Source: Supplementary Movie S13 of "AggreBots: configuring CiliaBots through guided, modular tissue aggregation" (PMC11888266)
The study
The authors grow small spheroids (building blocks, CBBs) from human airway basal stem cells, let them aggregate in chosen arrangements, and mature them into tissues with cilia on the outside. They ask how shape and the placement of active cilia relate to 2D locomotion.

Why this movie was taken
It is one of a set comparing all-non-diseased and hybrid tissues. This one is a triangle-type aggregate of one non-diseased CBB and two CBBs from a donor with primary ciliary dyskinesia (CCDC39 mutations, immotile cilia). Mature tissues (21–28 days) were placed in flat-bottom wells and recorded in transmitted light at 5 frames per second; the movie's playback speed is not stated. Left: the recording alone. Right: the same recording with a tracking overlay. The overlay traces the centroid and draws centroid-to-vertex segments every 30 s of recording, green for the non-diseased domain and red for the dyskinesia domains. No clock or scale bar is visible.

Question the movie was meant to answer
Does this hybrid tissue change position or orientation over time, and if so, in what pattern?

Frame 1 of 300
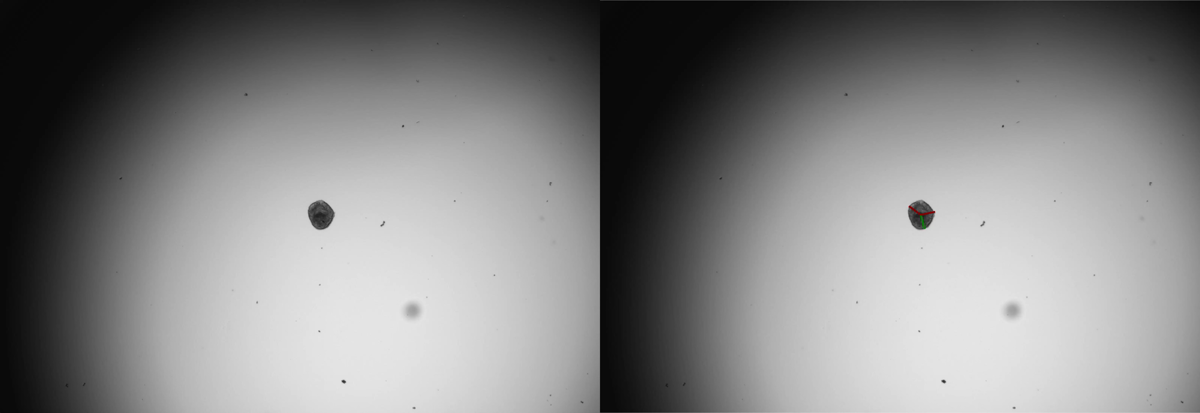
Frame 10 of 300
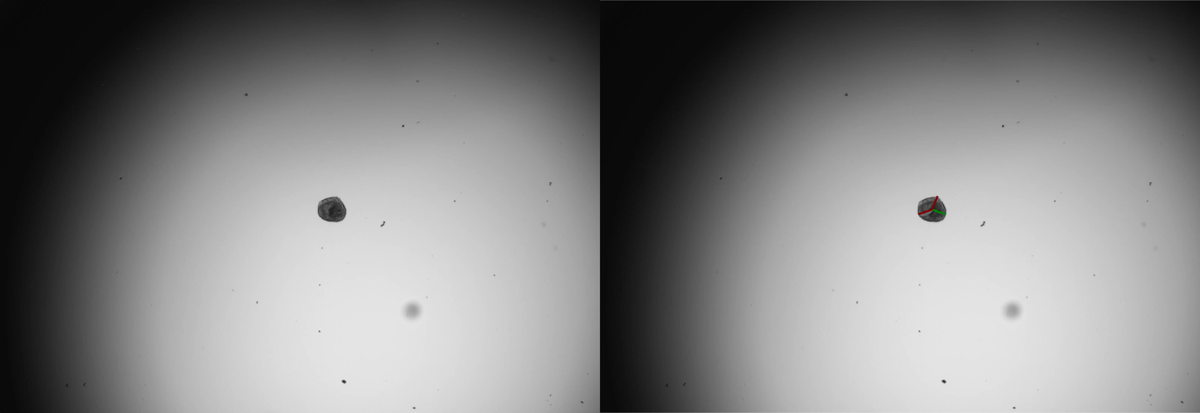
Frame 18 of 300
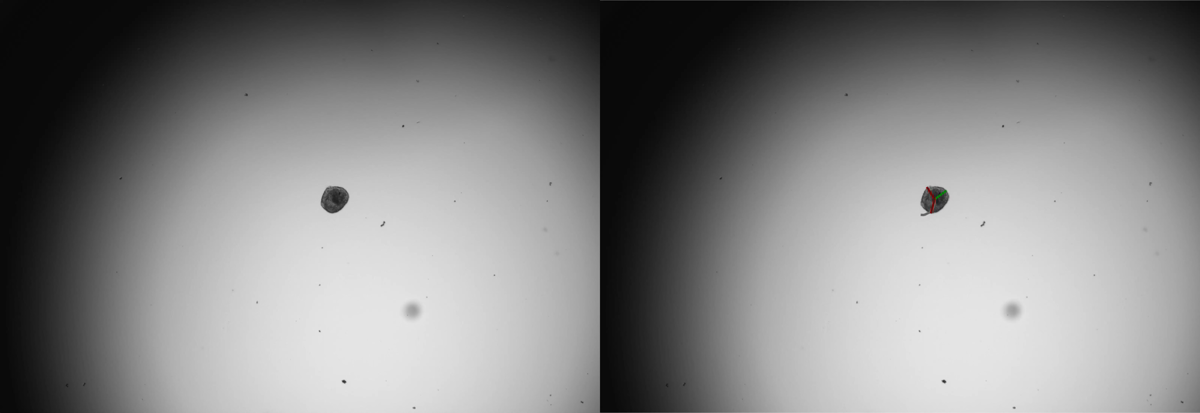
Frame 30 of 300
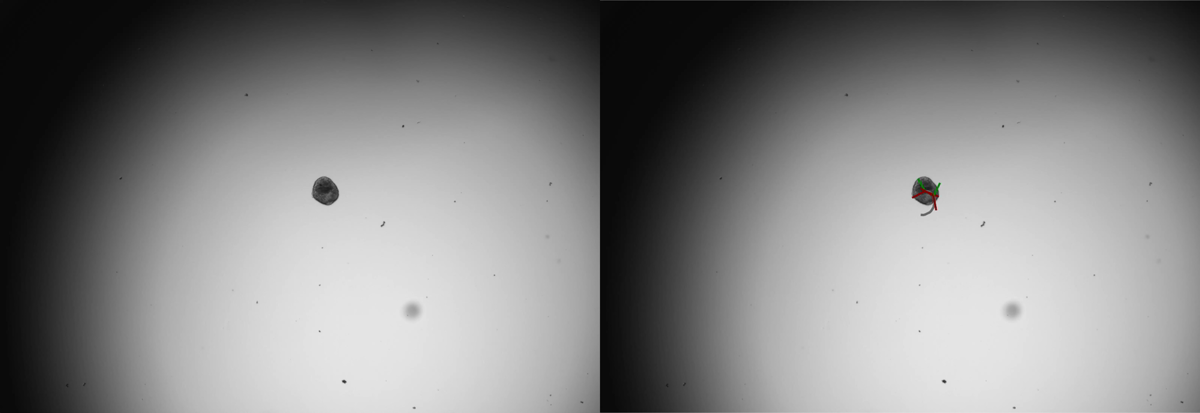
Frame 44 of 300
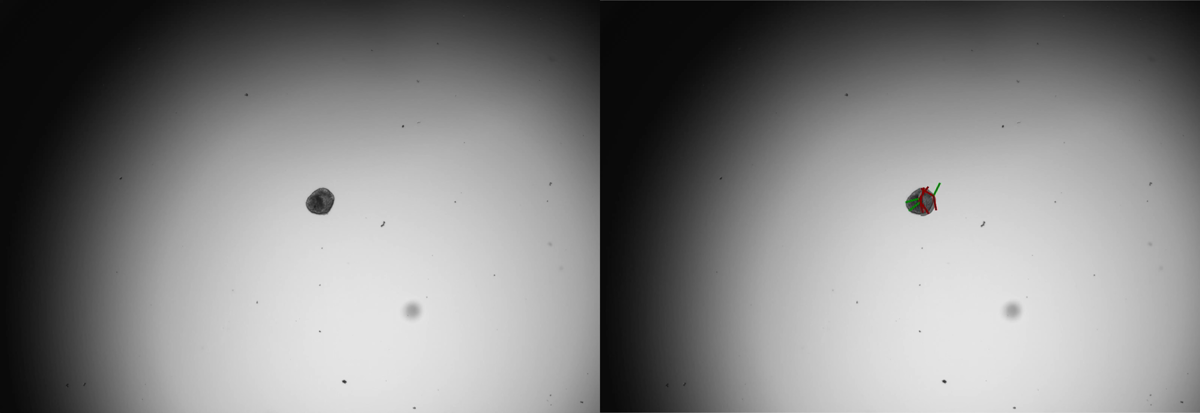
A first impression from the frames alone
Loop drift may be intrinsic: a slightly tilted spin axis could carry the tissue sideways without flow or dish tilt. Seen: all six turns end displaced in nearly the same dish direction, with travel fastest along the drift and slowest against it, while in-plane rotation stays nearly even. The notes attribute this to flow or floor tilt because steady thrust turning with the body should close each loop. That holds only if the spin axis is vertical. Established: at low Reynolds number, a fixed force and torque on a body give a helix about the rotation axis, and a spin component parallel to a nearby floor makes a body roll along it. Inference: if the axis is slightly tilted, the tissue could roll sideways, or the in-plane part of its axial thrust could push it, while gravity holds it on the floor. Either gives a chain of loops with drift fixed in the dish until the axis reorients. This is a cilia-generated alternative that the 2D tracking does not exclude. Near-even rotation and stable focus limit the tilt to a small angle and argue against free helical climbing.

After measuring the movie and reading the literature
Why a circling ciliated tissue drifts sideways
A small ciliated human-airway tissue circles steadily while its loops also creep in a nearly constant direction across the dish, and the recording cannot show whether a tilted spin axis or an outside bias such as a slightly sloping stage causes the creep.

The cause of the drift is untested: turning the well, a side view or a passive neighbour would be needed, and the one in-movie test for a tilted axis is confounded. What follows concerns one tissue.

The motion is real. This tissue, one third motile by design, turned 6.06 times in 300 frames, and 6 of 6 turns ended 12-16 px up and to the right of where they began. Its path splits into propulsion that rotates with the body at a steady 1.14-1.21 px/frame and a dish-fixed drift of 0.23-0.36 px/frame, whose direction turned slowly from 37 to about 53-62 degrees; neither part alone fits. Still marks rule out stage motion. With 1.5 s per frame and about 6 um per pixel, drift is near 1.2 um/s.

The first reader proposed that a tilted spin axis lets the tissue roll or push itself sideways. Two of two particles settling in the same well move down-right and stop by about frame 180, while the tissue moves up-right and drifts faster later. So a uniform flow is unlikely, though the particles are higher and far away.

The tilt is not shown. Rolling without slip needs about 10 degrees; rolling coupled only through liquid would need far more. The expected once-per-turn image change exists, at about 0.35 of texture contrast, within the range of simulated tilts. But oblique lighting gives the same signal, it appears in 4 of 4 motile movies without following drift, and it is weakest with the most even lighting and strongest with the least even, the middle two being out of order. No coherent axis was found.

A floor slope of a few tenths of a degree would suffice (inference; density assumed). Four of four fitted drifts lean upward on screen, though one goes up-left, and two further Fig. 3C traces end high. Against this, Fig. 5A ii seems to end low, the S12 and S14 fits are poor over the full movie, the drift changes within the movie, floor debris creeps right and down, and the one immotile tissue stayed put, possibly stuck.

The paper names the progressing loop-de-loop and plots this path in Fig. 5A iv without separating or explaining the drift; the journal passages read do not either. Verdict: observation confirmed and already plotted; an outside bias is somewhat likelier than a tilted axis, but the recording cannot decide.

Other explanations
1. Tilted spin axis: rolling or in-plane axial thrust (the reader's idea), about 25%. For: slow wander of drift direction suits a wandering axis; texture changes once per turn, locked to the dish, at 0.34-0.35 of texture contrast, which simulations give at about 5 to more than 20 deg depending on texture. Against: oblique light through thick tissue gives the same parallax; the signal is present in 4 of 4 motile movies (0.35, 0.21, 0.81, 0.64) and does not follow drift; it is lowest with the most even lighting and highest with the least even, though the middle two are out of order. No coherent tilt axis in S13 (coherence 0.02; simulated tilts 0.25-0.35). Drift/(omega x R) is 0.175, so slip-free rolling needs about 10 deg; liquid-coupled rolling (established to be weak near walls) needs far more; axial thrust equal to the in-plane thrust needs about 15 deg.
2. Uniform well-wide flow, about 5%. Against: 2 of 2 out-of-focus particles move down-right in step (first 30 frames +0.18 right, +0.63 px/frame down) and come into focus and stop by about frame 180, while the tissue moves up-right and drifts faster later. Specks at the top move right and slightly down. In S2 1 floater moves up-left, then curves down. Caveat: floaters are higher and far away; circulating flow with a different near-floor direction is not excluded.
3. Stage or camera drift: excluded by still marks.
4. Body-fixed propulsion alone: excluded (18 px misfit).
Remaining about 20%: a mixture or something not considered, such as orientation-dependent contact with the floor.

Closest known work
Nearest: PMC11888266 (opened), same movie, same progressing loops; left as new is only the numerical split into body-fixed and dish-fixed velocity. PMC12467051 (journal version, opened by passages): same loop-de-loop statement plus a linear-tendency metric; no tilt or drift cause in the passages read. PMC10811512 (Anthrobots, opened by passages): circular, linear and curvilinear paths related to cilia asymmetry; no such split in the passages read. Abstract openings only: PMC8187229 (simulated multiciliated helical swimming), PMC5070036 (squirmers with swirl, Volvox), PMC13430672 (cycloidal motion of field-driven magnetic platelets near a surface, with gravitational torque).

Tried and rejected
Aspect ratio as tilt readout: dish-fixed anisotropy 0.0017 +/- 0.0005 against body anisotropy 0.13; insensitive for a near-round body. Area first harmonic 0.4%: confounded by lighting gradient. Local texture offsets 0-0.57 px (injected 0.5 px recovered as 0.48-0.54): real but vary by feature. Axis direction from texture harmonics: simulations recover the axis within about 25 deg, S13 gives none. Mis-centring or simple slope shading as the source of the texture change: rejected (first-order coherence 0.06 against 1.0 in simulated shading). Second velocity harmonic: negligible. S2 floater track valid only to about frame 201, then jumps to the tissue; later part discarded. One debris patch (84,384) gave 3.7 px by centroid but 0 by correlation; not relied on. A check returned nothing and was rerun as a check.

